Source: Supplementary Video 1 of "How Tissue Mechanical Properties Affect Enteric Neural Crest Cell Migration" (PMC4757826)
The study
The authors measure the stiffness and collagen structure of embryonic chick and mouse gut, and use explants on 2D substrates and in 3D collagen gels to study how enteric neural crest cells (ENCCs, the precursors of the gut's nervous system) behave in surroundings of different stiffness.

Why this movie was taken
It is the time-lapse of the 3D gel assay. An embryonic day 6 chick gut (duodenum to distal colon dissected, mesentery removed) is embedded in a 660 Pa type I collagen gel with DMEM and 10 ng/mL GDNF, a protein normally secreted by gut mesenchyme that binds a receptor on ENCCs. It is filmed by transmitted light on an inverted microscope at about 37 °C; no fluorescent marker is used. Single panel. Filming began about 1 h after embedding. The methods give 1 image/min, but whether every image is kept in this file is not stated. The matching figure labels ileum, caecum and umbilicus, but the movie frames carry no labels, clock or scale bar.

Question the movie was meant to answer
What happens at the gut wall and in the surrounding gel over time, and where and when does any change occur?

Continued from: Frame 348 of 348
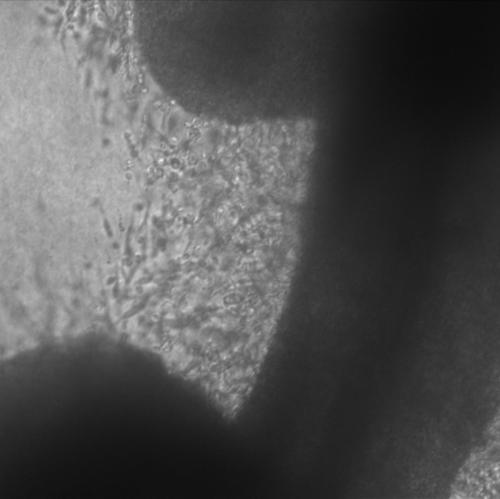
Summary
An embryonic day 6 gut in soft collagen released cells that gripped, entered and populated the matrix. Presumably, actin-driven protrusions found a hold first and cell bodies followed. GDNF probably encouraged this through RET on ENCCs: in other work the same dose draws ENCCs out of cultured E6 chick midgut (PMC10650322) and lengthens migration from mouse midgut in collagen (PMC12876838). The movie does not test it.

If every image was kept, filming lasts about 5.8 h. The steps are even, and the pace fits ENCC speeds for a caecal bud 300–400 µm wide, but neither interval nor scale is confirmed. The gel held no invading cells at first. By frame 46 (45 min), a cell at the ileal wall extended a forked process. Cells appeared in the gel on the ileum's other side around frame 77. Ileal footholds merged by frames 121–165 (2–2.7 h) and reached the umbilical mass by frame 209 (3.5 h), with leaders that changed often. The umbilical mass put out sparser, spike-like processes from about frames 77–82. The caecal bud released cells near its junction from about frame 90; along its free edge, a first body appeared near frame 229 and several cells by 288 (4.8 h). By frame 348 the caecal and ileal fields had met. After about frame 243 the front advanced at roughly a third of its earlier rate, while the ileal wall bulged steadily into the gel.

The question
Cells cross or leave the gut wall and invade the collagen, in a regional sequence. The presumed ileum is first and densest: one foothold at frame 46, both sides active by about 77–90, a broad front at 121, a continuous network at 165–209. Umbilical spikes follow at about 77–82 and cells near the caecal junction at about 90; the caecal free edge is bare at 209, occupied at 288 and joined to the ileal field by 346. The gel is first nudged away from the ileum, then from about frame 100 creeps back toward the invading cells. The movie answers where and in what order clearly for this explant, although some caecal and far-side cells may have come from outside the field. It answers when only partly, because the frame interval is not confirmed. Tissue names are inferred, and neither ENCC identity nor effects of stiffness or GDNF are shown.

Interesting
1. The opposite side of the ileum also seems to emit cells, with bodies in the gel by about frame 77 and a crowd by 100–121, close in time to the first wall. A companion movie of a whole gut likewise shows cells leaving both sides of its narrow intestinal limb. Emigration may be a property of the whole ileum rather than of one damaged wall. Fairly sure; another tissue could be the source here. Image whole explants with HNK-1 or SOX10 labelling and stain the outer covering for breaks.

2. Gel texture ahead of the ileum moves away from it until about frame 95, then reverses and creeps about two cell bodies toward the front by the end, against the wall's bulge; the bud's free edge draws back too. The turn coincides with mass emergence, so it could be cumulative cell traction, as seen with beads around mouse ENCCs (PMC12876838). Sure of the reversal, unsure of the cause, since explant drift is not excluded. Embed beads for 3D traction tracking and compare with blebbistatin.

3. Late mid-ileal cells become long spindles running along the front toward the bud (frame 348), as outward progress slows. Collagen strained between tissues, or contact between cells, could redirect them. Sure of the orientation, unsure of the cause. Image collagen by second harmonic generation, and vary the spacing between tissues.

